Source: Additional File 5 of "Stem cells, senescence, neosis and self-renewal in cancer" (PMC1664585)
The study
The authors use computerised time-lapse video microscopy to follow individual cultured cells, including large multinucleate or polyploid cells and the small mononuclear cells they propose derive from them, which they name Raju cells. They ask how such cells relate to tumour growth.

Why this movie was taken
It is one of six clips and follows a group of Raju cells of varying ages; the caption directs attention to the right half of the frame. The caption does not name the cell line or any treatment. Clip 3 is of human neuroblastoma HTB11 cells, so this may be the same line, but that is unsure. Single panel, greyscale, apparently phase contrast, with no fluorescent marker mentioned. Images were recorded every 10 min and play at 15 frames/s. There is no printed clock or scale bar. The green strip at the right edge appears to be a video artefact.

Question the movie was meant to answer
What happens over time to the size, behaviour and number of the small cells, particularly in the right half of the frame?

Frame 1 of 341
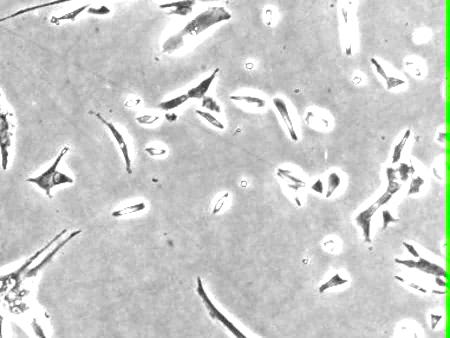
This is a sparse, mixed culture of adherent cells, probably a tumour line, in which small mononuclear "Raju cells" share the dish with much larger cells. The authors propose that the small cells bud from multinucleate or polyploid giants and then regain the ability to divide; a single frame cannot show that parentage. Attached cells of this kind normally grip the substrate through adhesions, extend actin-driven protrusions to crawl, and round up when they enter mitosis, because adhesions are dismantled and the cortex stiffens. The movie can test whether the small cells grow, migrate and multiply over about 57 hours.

At the start the population is at many stages of spreading. Most small cells are short spindles or triangles with few neighbours, so they have free substrate to move into. Several others are rounded and strongly refractile in phase contrast, meaning thick and weakly attached; they could be in mitosis, newly divided, or dying. On the right, small cells cluster against an elongated cell, and two compact cells sit side by side nearby, possibly sisters. The large, granular, vacuolated cell at the lower left, with long processes, looks like a giant or senescent cell, though its nuclei cannot be counted here.

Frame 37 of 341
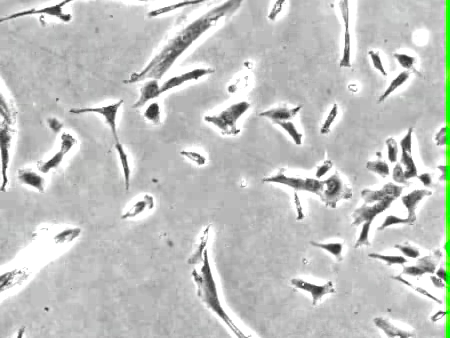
Over about 6 h the small cells become mostly more adherent and motile. Several that began rounded, including one at the upper right, flatten into dark spindles, which argues against death as the explanation for those cells. Flattening probably reflects new adhesions and actin-driven protrusion. In the right half, a compact cell spreads into a broad fan with its nucleus now visible, and the cluster opens into distinct small cells around its elongated neighbour.

More cell bodies can now be told apart there, but this is not yet clear proliferation. A refractile doublet at upper centre-right separates into two cells that move apart, perhaps daughters finishing division. Nearby, a two-lobed dark cell resolves into two without visible rounding, so it may simply have been two touching cells.

Contacts keep changing: one small spindle joins a long cell, while the large upper cell extends and meets small cells. The lower-left giant becomes strongly refractile, probably thickening as it retracts; its fate is open.

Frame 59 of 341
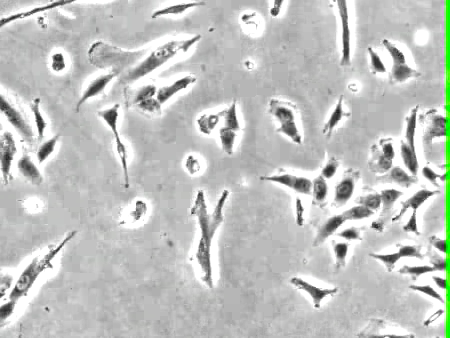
Motility and spreading dominate over these roughly 4 h. In the right half, small cells crawl toward the elongated cell's group, turning two clusters into one loose chain. Two spread bodies there also resolve into rows of cells without rounding: a bright seam forms between the fan-shaped cell's nucleus and its neighbour's within about an hour before they separate, and clefts leave the elongated cell as at least three compact units. These could be cells that had overlapped or lain tightly joined, or a multinucleate body partitioning its cytoplasm. More cells are distinguishable, but I see no mitotic rounding and splitting, so this is not proof of growth in number.

The large cells are active too. The upper one pushes a broad thin lamella from one end as the other retracts, probably by Rac-driven actin assembly and rear contraction. The lower-left giant flattens again and shows a nucleus, so its refractile phase was reversible retraction rather than death.

At left, a dark body thickens at the tip of the branched cell's arm, parts as the arm withdraws, rounds, then spreads into a spindle. A small body already lay beside the tip, so contact is at least as likely as budding. A cell leaving the upper-left process rounds and becomes two-lobed, a candidate division.

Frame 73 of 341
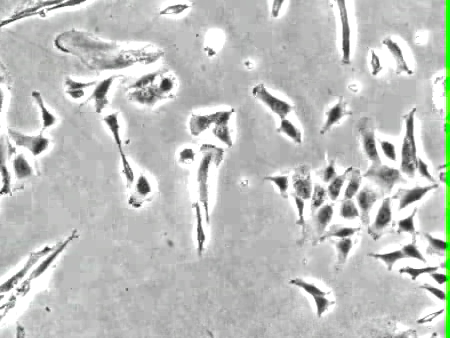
The small cells are now proliferating as well as crawling. In the right-hand group, a flat cell with a clear nucleus rounds into a bright refractile body, and within about 20 min two dark, narrow cells lie side by side in its place; they then flatten among their neighbours. This is the first convincing division seen in the group: mitotic rounding probably reflects loss of adhesions and cortical stiffening, and the respreading their reversal. The loose chain packs into a cobblestone-like patch, so crawling and new contacts also contribute to its density. A vacuolated clump above resolves into two separate cells without visible rounding, so it doesn't count as a birth.

At left, the two-lobed candidate becomes one body, then looks cleft again and spreads, leaving division unproven. A blebbing rounded cell reattaches at the long thin cell's tip, so it too was not dying. The large upper cell advances behind its lamella as its rear retracts, coordinated whole-cell migration.

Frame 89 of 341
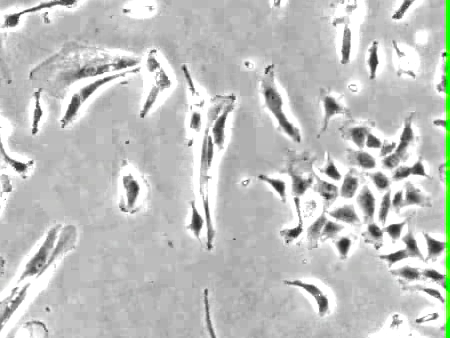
The right-hand group has entered a burst of division. Over about 2.7 h, the small dark cell between two spindles rounds up refractile, followed by two more cells deeper in the patch and then one at its lower-left edge. At each site, compact dark cells appear within about 20–50 min and settle among their neighbours, as expected of daughters re-adhering. Beside the lower-left site, a neighbouring cell with a clear nucleus has only now turned refractile and granular, so it is a new candidate rather than the same division still unfinished. Such clustering in time may reflect shared ancestry and similar cell-cycle timing, though lineage isn't traced here. The patch is now denser, with smaller polygonal cells, so division clearly adds to crawling.

Elsewhere, rounding is not always mitosis: the isolated refractile cell near the centre stays round for about 2 h, then attaches and elongates as a spindle, so it was alive. At left, the long thin cell withdraws toward the cell at its tip, leaving one visible body; overlap, engulfment or fusion cannot be distinguished. The large upper cell broadens its lamella without dividing.

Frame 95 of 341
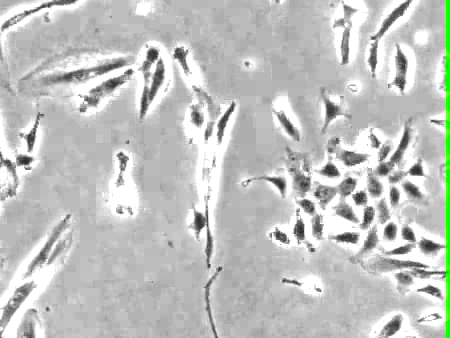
The right-hand patch keeps dividing. The refractile, granular cell at its lower-left edge gives way within about 20 min to a compact dark cell and a narrow one, supporting a completed mitosis. Then a broad polygonal cell in the middle of the patch rounds up abruptly, stays refractile for about 20 min, and is replaced by two small dark cells that separate and begin re-adhering. Each division yields smaller cells, so the falling cell size here probably reflects cytoplasm being split faster than it regrows, along with crowding. One cell at the patch's upper edge has just turned refractile, perhaps the next to enter mitosis.

Outside the patch, the crescent-shaped cell contracts into a refractile body but keeps a thin process; this could be early mitosis or retraction. At upper right, a refractile cell elongates again as one spindle, either reversible rounding or a division whose daughters stay pressed together. Beside it, the contracted end of a long cell reappears as more than one compact body, a possible division. At left, the body formed when the long thin cell withdrew onto its neighbour contracts and turns refractile, so whatever happens next may involve two cells.

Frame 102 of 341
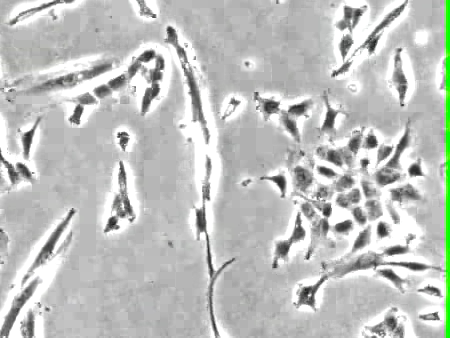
The right-hand patch keeps multiplying. The refractile cell at its upper edge becomes two adjacent dark cells within about 40 min, and a polygonal cell in the middle rounds up and gives way to smaller bodies, probably another mitosis. Above the patch, a spindle turns strongly refractile and about 20 min later three small cells occupy its site; this could be a multipolar division, or an ordinary one plus an incoming cell. The crescent-shaped cell, rounded since the last note and refractile for about 50 min in all, respreads as a four-cornered body with a bright gap at its centre, touching the elongated cell. Its shape leaves both retraction and a division with apposed daughters open.

At left, clefts turn the elongated cells beside the large lamellar cell into chains of compact segments over about 30 min. A multinucleate cell may be partitioning its cytoplasm, as the authors propose, but more than one cell already lay in each chain, and the lower end of one had just been refractile, so ordinary division and separating neighbours may explain much of it. The body formed from the long thin cell and its neighbour pinches off a small dark piece, which may simply be the two cells parting again.

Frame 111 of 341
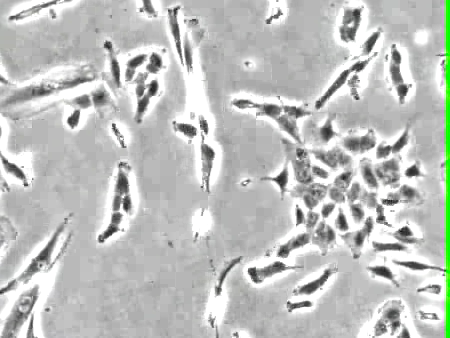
Division continues as cells separate and disperse. At the right-hand patch's lower right, two cells in turn become refractile and give way within about 20–30 min to narrow dark bodies, and a third site higher on that edge has just turned from bright to several dark fragments. Below the patch, the formerly crescent-shaped cell shows a cleft within about 20 min, becomes two bodies joined by a narrowing waist, and these part about an hour later. Because it had rounded first, mitosis is now likelier than mere retraction; in the authors' clip of a Raju-cell mitosis the rounded cell also stretches out before parting. The flat cell that had been tethered to it moves away with a broad front and trailing tail, probably through protrusion ahead and myosin-driven rear contraction.

At upper right, the spindle that had rounded develops a transverse cleft, also suggesting late separation of daughters. At left, the segmented chains loosen and one segment becomes a free spindle. The body formed from two cells now contains at least four compact units, and its small detached piece stays separate and elongates, favouring a living cell. The central strand breaks up: two spindles separate at its upper end, and a dark body along it rounds abruptly, in mitosis or recoil.

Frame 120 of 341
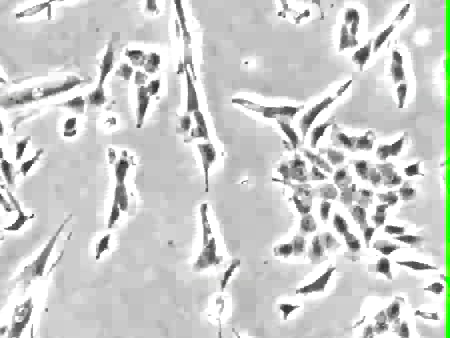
The right-hand patch pauses in its dividing while it exchanges cells with its surroundings. At its lower-right edge, the dark fragments left by the last rounding settle within about 20 min as compact cells, completing a probable division, and two narrow cells below them, previously pressed together, slide apart. I see no new cell in the patch round up and divide over the remaining hour or more, and the number of distinguishable cells holds roughly steady. The spiky cell on the near edge is drawn into the patch, and a spindle sliding in from above docks on its upper edge and parts from the cells behind it without rounding. Meanwhile the cell with the trailing tail crawls away to the central strand within about an hour, so the patch gains and loses cells by migration too.

The cell that rounded along the strand stays round for at least 40 min, briefly shows a dark spot at each end, then elongates beside the migrant. This fits mitosis, but two daughters cannot be distinguished.

At left, the lowest unit of the isolated cluster breaks free as a spindle, again showing that its units can live independently, though not how they arose.

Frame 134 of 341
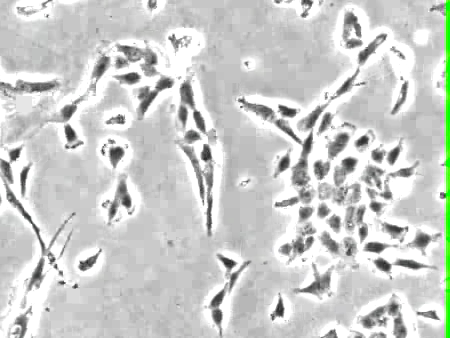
The right-hand patch returns to dividing while cells link it to its surroundings. A long dark cell low in the patch rounds up refractile within 20 min, and two shorter dark bodies occupy its site within another 30 min, probably a completed mitosis. A spindle near the upper-left edge rounds for about 20 min and leaves two dark bodies pressed together across a thin seam, then heart-shaped in outline, a convincing division whose daughters stay joined. At the lower-left corner another cell is refractile for about 40 min before small dark bodies appear. At the right edge, a broad cell with a clear nucleus flattens for over an hour, then abruptly turns refractile, probably entering mitosis. Above, spindles extend and bridge patch to neighbours, forming a chain of contacts.

Separation without rounding also continues. The isolated cluster at left parts into two bodies, each still able to crawl. The pair along the central strand splits: one joins the strand, the other stays below. The strand's upper process recoils into a refractile mass, probably after losing adhesion; its fate is open. The large lamellar cell is now withdrawing from its neighbours.

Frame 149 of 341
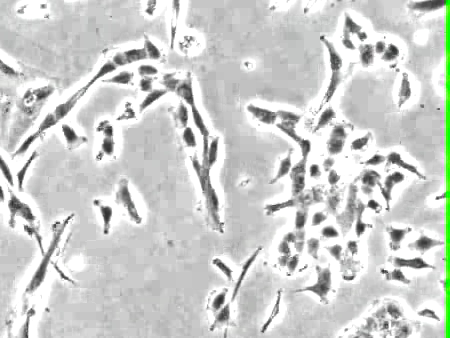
The right-hand patch keeps turning over by mitosis while its members continue to trade contacts. The cell that had rounded at its right edge now resolves: within about 30 min dark bodies occupy its site, and they spread into spiky, motile cells, supporting a completed division. At the lower-left corner, cells turn refractile and dark compact cells reappear within about 20–50 min, and a cell among those just outside the lower right does the same; both are probably divisions. A cell in the upper middle has just become refractile, perhaps the next mitosis. Nearby, the heart-shaped pair left by the earlier rounding finally parts about 3 h after that division, so here a separation without rounding is the late parting of sisters. The patch's centre looks paler and granular, probably because those cells are flatter.

Above, a crescent forms as two cells join, then parts within an hour, so contacts here are transient. At the top of the central strand, a spindle leaves the refractile mass, leaving a granular sphere behind; budding, or separation from a dying neighbour, would both fit.

At left, spindles align end to end into a long cord, and the large lamellar cell flattens again, showing its retraction was reversible.

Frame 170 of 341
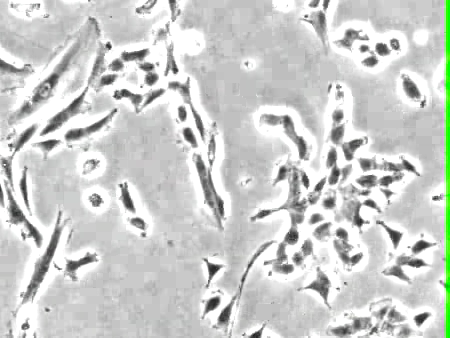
The right-hand patch both divides and reorganises. Its refractile upper-middle site gives way to compact dark cells within about 40 min, supporting the mitosis suspected earlier. Later a small compact cell left of the column flattens into a curve and stays refractile for nearly an hour before dark narrow bodies flank its site, and a cell at the lower-left corner rounds for about 20 min and leaves compact dark bodies; both are probably divisions. The spindle above crawls away, drawing out a thin tether that breaks after about 2.5 h, and leaves a column of small cells reaching upward. The upper-left branch parts from the patch as a bent cord, probably as migration pulls on weak cell–cell contacts.

At left, the large cell spreads a very broad lamella along the cord while the cord's thin bridge parts, leaving an elongated body and a cluster of compact cells. Below it, the two-bodied cell separates: one body joins a spindle, while the other and a nearby small cell round into granular, refractile bodies. Mitosis, detachment and death all remain possible. The adjacent spindle becomes two bodies after its lower end turns refractile, so division, budding or separation of overlapping cells remain unresolved.

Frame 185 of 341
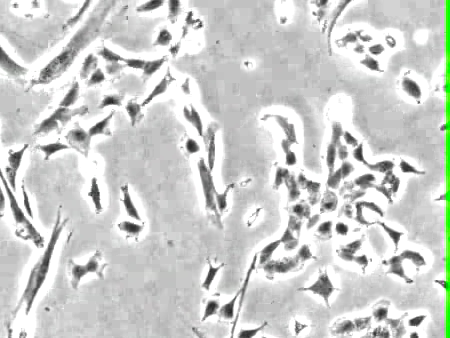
The right-hand patch keeps dividing at its edge while cells rejoin or leave it. The lower part of the bent cord turns refractile for about 20–30 min, then compact dark bodies replace it and reconnect the cord to the patch, probably a mitosis. The cell topping the column rounds too but stays refractile for about 2 h, longer than most divisions here; delayed mitosis, detachment or death could explain it. The spiky cell at the patch's left edge is replaced by an isolated refractile body, probably the same cell detaching.

At left, the broad lamella collapses and the large cell shifts away as its trailing end retracts, while the cord beside it breaks into shorter cells. A spindle and a branched pair also separate without rounding, again leaving division, budding and unmasked contacts unresolved. Of the two granular bodies, the lower respreads as a spindle, so it was alive; the upper remains refractile. The cell below narrows into an hourglass, but is still joined.

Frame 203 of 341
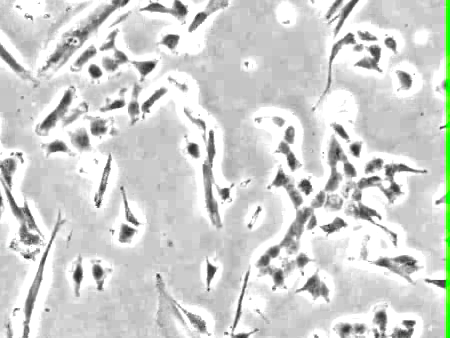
The small cells are loosening the right-hand patch and changing contacts more than they are clearly multiplying. Two compact cells at its centre come together over about 1.5–2 h and now look like one spiky body. Overlap, tight contact or fusion could all do this, and it warns that a "single" cell later parting in two need not be giving birth. At the lower-left corner, a flat granular mass opens into several compact bodies without rounding. Beside it, the cells below the patch's centre contract into a refractile mass within about 30 min and stay bright for an hour, leaving pale granular material; mitosis, detachment or death remain possible.

The cell topping the column has now stayed refractile for about 5 h, which makes an ordinary mitosis unlikely.

At left, the hourglass cell completes its separation: its neck thins and two spindles move apart without rounding. Late cytokinesis or partitioning of a binucleate cell would both fit. Meanwhile, a large cell crawls in from below behind a broad, thin lamella, and two compact small cells beside it close up against its flank until they too look like one body.

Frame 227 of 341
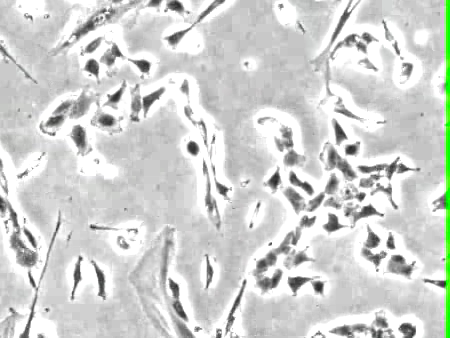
The right-hand small cells recover from rounding and disperse, so the group now grows by re-spreading as well as by division. The cell topping the column, refractile for over 5 h, flattens into one visible elongated body, so it was alive; prolonged weak attachment now fits better than death. Below the patch, the bright mass gives way within about 1.5 h to several compact cells that spread apart, arguing against wholesale death and favouring at least one division. The spiky cell at the lower-left corner becomes two without clear rounding, so its division is unproven.

The large cell entering from below widens its lamella, and the single dark body along its flank resolves into two. Two small cells had closed up at this spot shortly before, so the simplest reading is that they come apart again; it resembles the budding the authors propose but gives it little support.

At left, a spindle spreads into a triangle, then contracts into refractile material within about 40 min, entering mitosis or detaching. The hourglass cell's two products remain separate and elongate, showing that both can live independently.

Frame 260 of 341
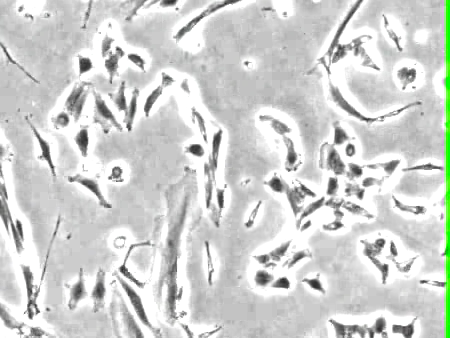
The right-hand group is now dispersing more than dividing. Over about 5.5 h, spindles leave its right edge, the bridge to its lower-left corner parts, and the remaining cells look flatter and less packed. Above it, a cell stretches into a long crescent joined to the elongated cell. Protrusion probably pulls weak cell–cell contacts apart, so a less crowded patch needn't mean cell loss.

At left, the contracted refractile cell respreads within about an hour as a dumbbell, whose waist thins and parts within a further 1.5 h or so. Rounding followed by narrowing supports mitosis over detachment. One product stays spread; the other shrinks into a small rounded body, fate unknown. The refractile cell beside them also re-adheres as a spindle.

Below, a rounded cell with a process yields a motile cell and leaves a ring-like, inert-looking sphere, suggesting separation from a dying partner or remnant. The large cell withdraws its broad corner and elongates toward the strand; its flanking bodies shift and merge in outline, weakening the case for budding.

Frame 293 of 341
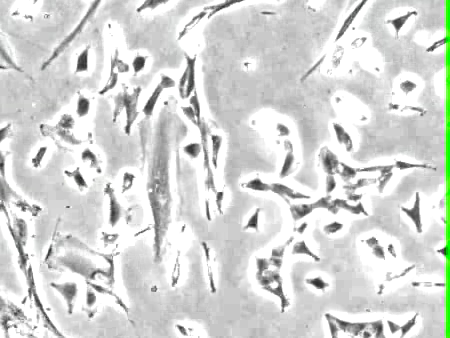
The right-hand group is rewiring into branching cords, with no division I can follow clearly. Over about 5.5 h a departed spindle docks again to form a long right arm, and the lower-left corner cells stretch into a column toward the patch. Tension probably draws the contacts into strings. Above, the crescent detaches from the elongated cell and its body recoils into a refractile mass, leaving a thin piece at its far end; lost adhesion under contractile pull would explain this. The angular cells beside the elongated cell round too and remain refractile, fate open.

At left, the large cell advances its broad lamella as its rear releases. Bodies near that rear round, then a free spindle remains, so at least one was separable, though budding is unproven. A second large cell spreads into a fan. Nearby, two small cells contract and three compact ones follow, a possible mitosis.

I called the ring-like sphere inert too soon: it darkens, elongates and may be a vacuolated living cell.

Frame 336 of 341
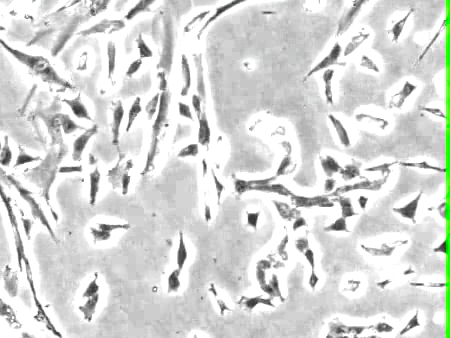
The small cells are now mostly re-spreading, aligning and reconnecting, with no division I can follow convincingly over about 7 h. At upper right, the refractile angular cells left open last time flatten into spindles and a pale spread body, and the recoiled crescent also begins to flatten, so both contractions were survivable detachments. The patch's left arm lengthens, while its lower column thins into loose strings. A nearby compact cell turns refractile, then stretches into a string as one visible body, favouring reversible retraction over mitosis.

At left, the hourglass cell's two products, separate for about 20 h, touch and within about 1.5 h share a single outline that persists. Overlap, engulfment or fusion would all fit; cells here can come together as well as part. A small cluster flattens and its neighbours become roughly parallel spindles, probably through contact guidance. The large cell narrows into a strap as its broad lower end retracts, drawing out a long upper process; no small cell is clearly shed from it. Another large cell, its nucleus visible, crawls in from the upper left. Below, a spindle forms a two-lobed chain without rounding, so partitioning and adjoining cells both remain possible.

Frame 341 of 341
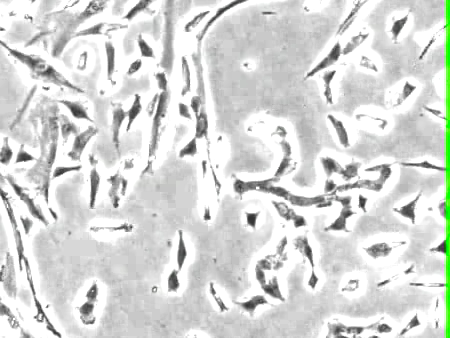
The small cells end the movie still adjusting adhesion and shape, with no division evident in these last 50 min. On the right, a refractile cell below the patch darkens into a spread body, and the once-recoiled crescent shows more dark cytoplasm, so both are probably re-adhering. The patch's arms barely move, while two short bodies near the re-adhering cell become one thin refractile line, through contact, overlap or stretching.

At left, an isolated wedge-shaped cell loses its broad body within about 20 min and becomes a thin rod, probably by actomyosin retraction along its remaining attachments. The large cell narrows and a pale spread cell condenses beside its neighbour. The two-lobed chains remain joined, so partitioning is unproven.

Overall, the right-hand small cells multiplied by mitosis, most intensely at about 13–18 h and probably until about 29 h, then mainly dispersed and rewired. Their size fell with division and crowding, then varied with spreading. Several separations without rounding involved cells that had divided or come together earlier, so budding from large cells stays unconfirmed.

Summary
This is a mixed adherent culture in which small mononuclear cells crawl, divide and change contacts beside much larger cells. Attachment drives much of what we see: cells that lose adhesion round up, then re-spread. Over the first 12 h small cells flattened, migrated and gathered around an elongated cell on the right; the first clear mitosis there came at about 11 h. From about 13 to 18 h that group went through a burst of roughly ten roundings, most lasting 20–30 min and giving compact daughters, which built a dense patch of small polygonal cells. After a pause near 19–20 h, probable divisions continued to about 29 h, while cells also joined and left. From about 34 h contacts loosened and cells dispersed. By 49–57 h the patch had become branching cords and scattered spindles, probably drawn out by contractile tension, and I could follow no clear division there. The large cells mainly extended and retracted lamellae. Some small bodies separated without rounding; several of these were sisters from an earlier mitosis or cells that had come together before, and the rest remain unresolved.

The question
The movie answers this partly. On the right, small cells clearly multiplied: an approximate count of dark bodies in the patch area rises from about 12 at frame 1 to about 30 at frame 73 and 45 at frames 104–116. Most of the first rise came before visible mitosis there, through crawling, flattening and resolving of joined bodies; the later rise coincides with the burst. Cell size fell as divisions and crowding outpaced growth, then varied with spreading, so visible area is a poor measure of volume. Behaviour shifted from crawling, to dividing, to dispersing and cord formation (frames 227–341). The patch later held fewer distinguishable cells, under 30 at the end, but exits, overlap, fusion and death cannot be separated. The movie does not establish that small cells bud from giants, because nuclei and lineages are not traced; the most bud-like event, two bodies along a large cell's flank, occurred where two small cells had closed up against it hours earlier.

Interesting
1. Divisions clustered at 13–18 h, continued more sparsely to about 29 h, then became hard to find. Shared ancestry could synchronise the cycles, and crowding, medium depletion or senescence could end them. I am fairly sure of the burst, but not of its cause. Lineage tracking with a FUCCI cell-cycle reporter, with and without fresh medium, would test this.

2. Rounding had more than one outcome. Some cells re-spread as one body and parted only later, as the crescent-shaped cell did about 2 h after it began re-spreading; one cell atop the column stayed refractile for over 5 h, then flattened as one body. Interphase cells can also round after partial loss of adhesion (PMC10165398), and mitotic arrest followed by slippage into a polyploid state is another possibility. I am confident that cell survived, but not which explanation holds. Labelled histone, with an adhesion marker, would distinguish them.

3. Cells come together as well as part. Two cells near the patch centre came to look like one at about 32–34 h, and at left two cells that had been separate for about 20 h shared one outline from about 54 h. Meanwhile the patch became smooth cords with boundaries hard to see. Overlap, engulfment and fusion are all possible; I am sure of the rearrangement, and unsure about fusion. Mixing cells with two different cytoplasmic labels plus a membrane dye would test fusion; myosin inhibition would test tension in the cords.

